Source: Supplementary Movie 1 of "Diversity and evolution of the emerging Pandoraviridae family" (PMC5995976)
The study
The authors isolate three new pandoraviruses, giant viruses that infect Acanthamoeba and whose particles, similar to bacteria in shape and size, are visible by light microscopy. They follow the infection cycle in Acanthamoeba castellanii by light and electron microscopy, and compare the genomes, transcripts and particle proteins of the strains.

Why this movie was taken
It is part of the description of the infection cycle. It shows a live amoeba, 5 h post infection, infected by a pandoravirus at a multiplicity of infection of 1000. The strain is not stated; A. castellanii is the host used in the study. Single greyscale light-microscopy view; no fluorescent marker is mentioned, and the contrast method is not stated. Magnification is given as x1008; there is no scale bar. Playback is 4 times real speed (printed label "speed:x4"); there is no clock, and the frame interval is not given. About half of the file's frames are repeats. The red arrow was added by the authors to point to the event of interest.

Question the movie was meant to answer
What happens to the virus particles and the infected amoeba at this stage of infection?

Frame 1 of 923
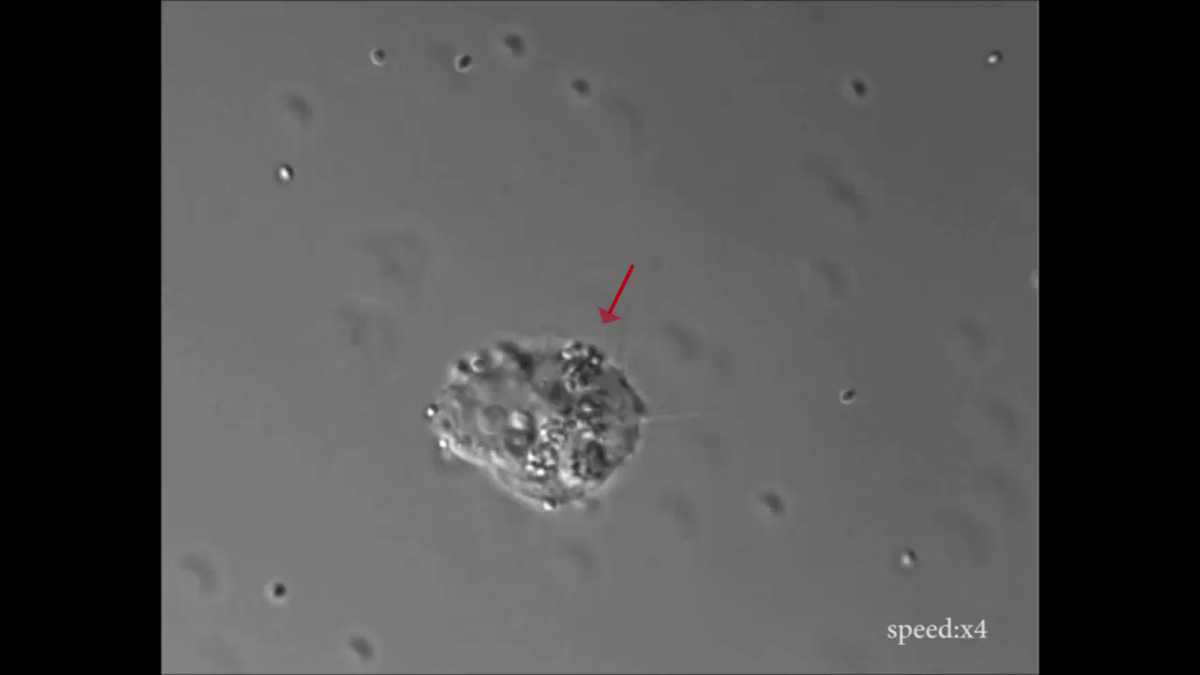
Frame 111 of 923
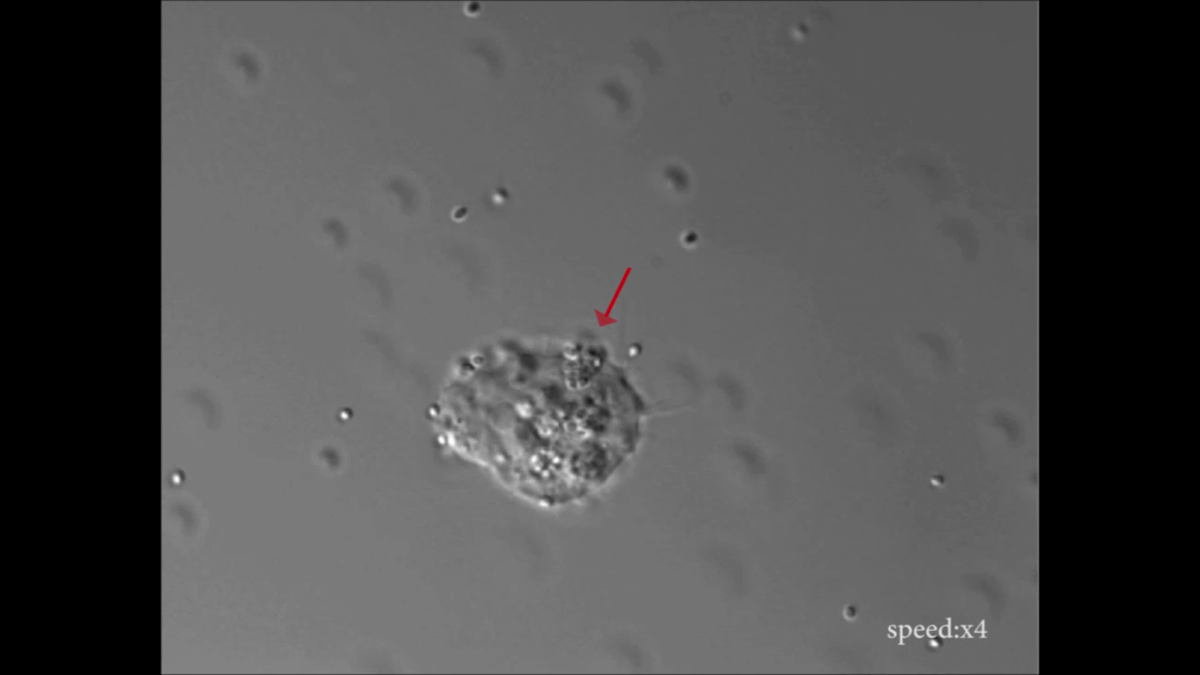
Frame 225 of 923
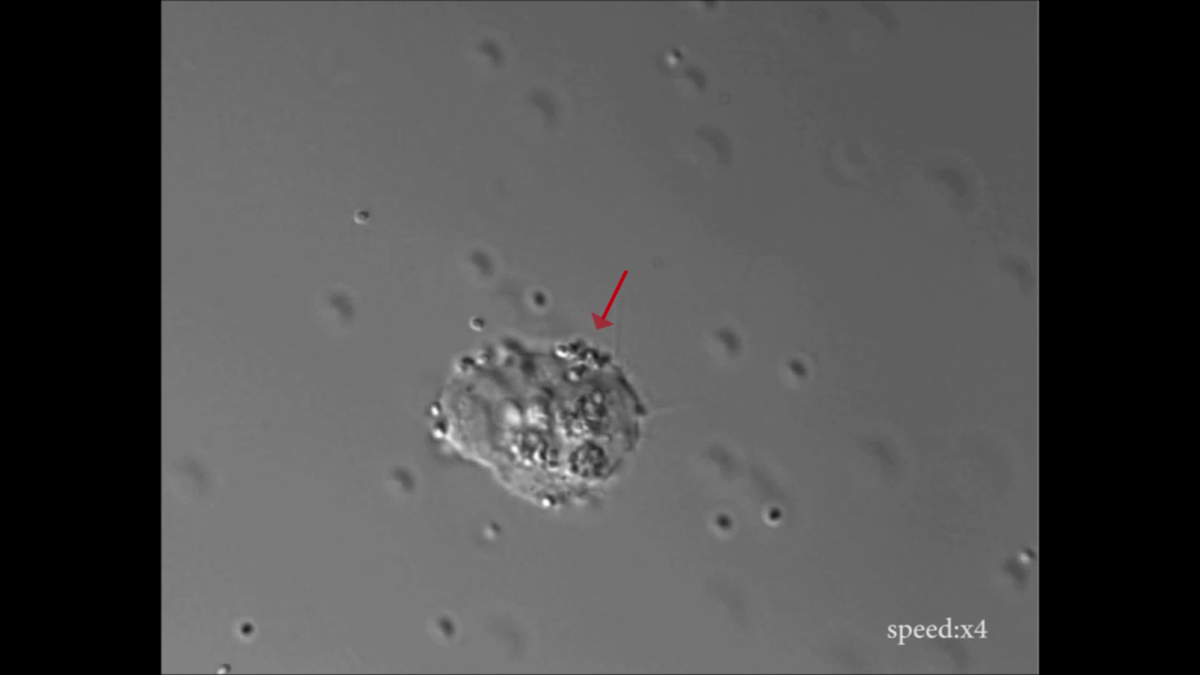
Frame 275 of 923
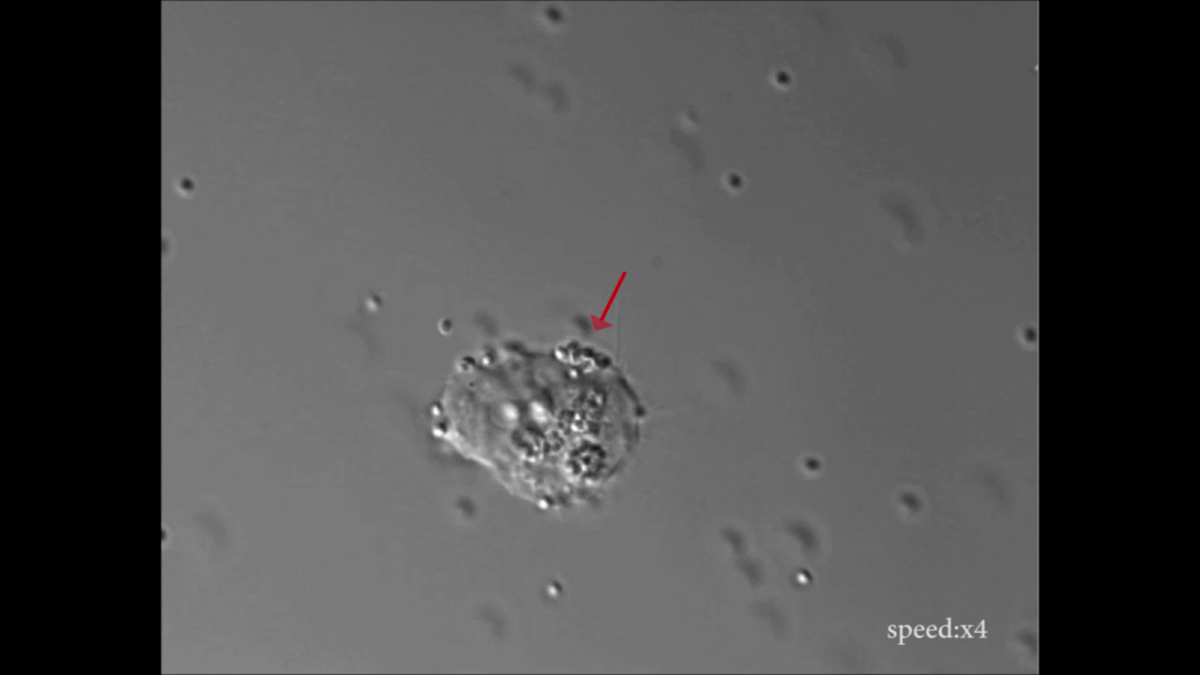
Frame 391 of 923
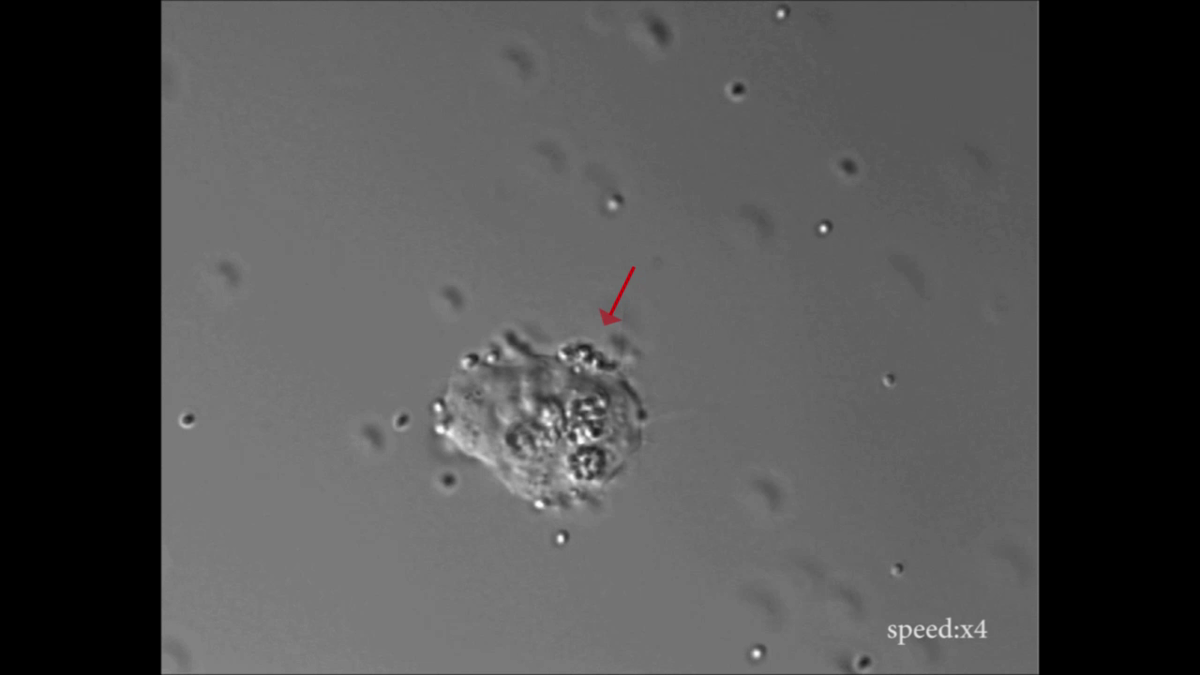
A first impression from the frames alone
The packet may be an open or reversing phagocytic cup, not a closed vacuole that fuses and opens. Seen: at frame 1 the packet already touches the margin and dips into the cytoplasm. A virion stands outside its outer edge by about frame 53. The inner part shrinks gradually, and by about frame 391 nearly all of it lies outside the cell contour. No sudden opening or membrane is resolved. Inference: three routes fit this slow outward eversion: exocytosis of a progeny vacuole, expulsion of an undigested phagosome, or reversal of a stalled cup that never sealed. With a multiplicity of 1000, 5 h post infection and many free particles, the last two are real alternatives. Each would change what 'release' means here.

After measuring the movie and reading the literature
Virus-filled pocket pushed out; its origin is unproven
The one movie offered as proof that living amoebae release new giant-virus particles starts with the virus-filled pocket already at the cell edge, so it shows particles being pushed out but cannot tell new viruses from swallowed ones being spat back.

What cannot be tested comes first. No membrane, dye or inoculum label is present, so this movie cannot show whether the packet was ever sealed or whether its virions are new. Everything below concerns one packet in one cell.

The outward movement is real. At frame 1 the packet is a wedge at the upper margin, with outer particles at the edge and an inner rim dipping into the cell. By frames 225-261 most of it lies flat on the surface, and it remains attached to the end. The inner rim is nearly still for a hundred frames, then retracts as the mouth widens, so the change is not steady from frame 1. A control weakens the number: over the whole interval, ridges in a deep vacuole moved up to 9 pixels, nearly as much as the rim's 10. Only over frames 101-191 does the rim clearly exceed them, 8 pixels against 1-3. The visible loss of the wedge carries the claim. A focus change near 195-240 means the final flattening cannot be called a sudden opening.

The virion noted at frame 53 projects from the packet at frames 47-51, hovers, then floats off at 89-97. Elsewhere only 8 of 209 particles came into focus without warning, so emergence from the packet is likelier than arrival, but this is one particle and the region had earlier fluctuations. If it emerged, the packet was open before its main retraction, and any fusion went unrecorded.

A cup that never sealed fits this, but so does a vacuole that opened earlier; I favour the vacuole because similar particle-filled vacuoles lie deeper in the cell. None of these discharged. The cargo leans toward swallowed virus: the clip is at 5 h with 1000 particles per cell, whereas the text places mature virions and their release at 8 h, and a later paper says 8-10 h. One strain finishes in 8 h and the filmed strain is not named, so progeny remains possible. I put egested inoculum at 45%, progeny at 30%, reversing cup at 17% and a surface fold at 8%.

A reviewer asked how entry was excluded, and this movie was the reply. It answers direction, not sealing or origin. Egestion of undigested phagosomes is known in Dictyostelium 2-6 h after feeding, and similar ambiguity is admitted for cedratvirus. This is a limit on what the movie proves, not a demonstrated new mechanism.

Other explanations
1. Exocytosis of a progeny vacuole (authors' reading), about 30%. For: outward direction is right; TEM labelled mature particles in vacuoles (Supplementary Fig. 1c); fastest strain 8 h. Against: 5 h versus stated 8 h; excess inoculum; no sealed-to-open step recorded.

2. Stalled phagocytic cup that never sealed and reverses, about 17% (first reader's headline). For: at the surface from frame 1, likely early access, gradual shallowing with a widening mouth. Against: deep, many particles, resembles deep vacuoles; no engulfing lips or capture seen. History before frame 1 is missing, so it is neither shown nor excluded.

3. Adherent surface cluster in a fold, with cell-shape and focus change, about 8%. For: many virions adhere to the margin; focus change at 195-240; deep-vacuole ridges also moved up to 9 px. Against: visible loss of the inward wedge and rim movement in 101-191, before the focus change.

4. Net uptake during this interval: contradicted by the direction of movement in the one packet.

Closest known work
Nearest, PMC2796722 (passages opened): Dictyostelium egest phagosomes with undigested yeast, best seen 2-6 h after feeding, over minutes, and sometimes prematurely. Same kind of event; different amoeba and cargo, with membrane markers absent here.

PMC5995976 (source, opened): same movie read as progeny exocytosis; reviewer raised direction.

PMC9879987 (passages opened): says new virions become visible 8-10 h post infection and are released by lysis or exocytosis; treats exocytosis as established and does not address inoculum.

PMC5838162 (passages opened): Cedratvirus exocytosis inferred from EM; authors could not affirm from 2D that particles were outside. Same ambiguity, no live event.

PMC8552732 (passages opened): time-lapse release of P. japonicus; vacuole opening not resolved.

PMC6048876 (passages opened): P. massiliensis, 13% of transcripts detected in first 4 h, 69% at 6 h; other strain.

PMC10100661 (passages opened): Acanthamoeba food vacuoles take up latex beads; cites Stewart & Weisman 1972 and Bowers & Olszewski 1983, neither available (titles only).

Left as new: only that this pandoravirus movie does not separate inoculum egestion from progeny release, with the early-open and timing evidence.

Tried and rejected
Packet-area segmentation filled its window. Bright-peak counts of virions, 13-21, are focus-dependent. Motion inside packet versus vacuoles: packet interior 1.7-2.9 before frame 250, deep vacuoles 5-8 and 1.9-3.3, so motion does not tell open from sealed. Control ridges: only the deep-vacuole ridges were stable, and over the whole interval they moved nearly as far as the rim; the rim claim was narrowed to 101-191. Steady shrinkage from frame 1: rejected. Sudden opening at 221-229: not accepted because of focus. Looking for a second discharge: none seen. Literature: ten searches of open papers, limited.

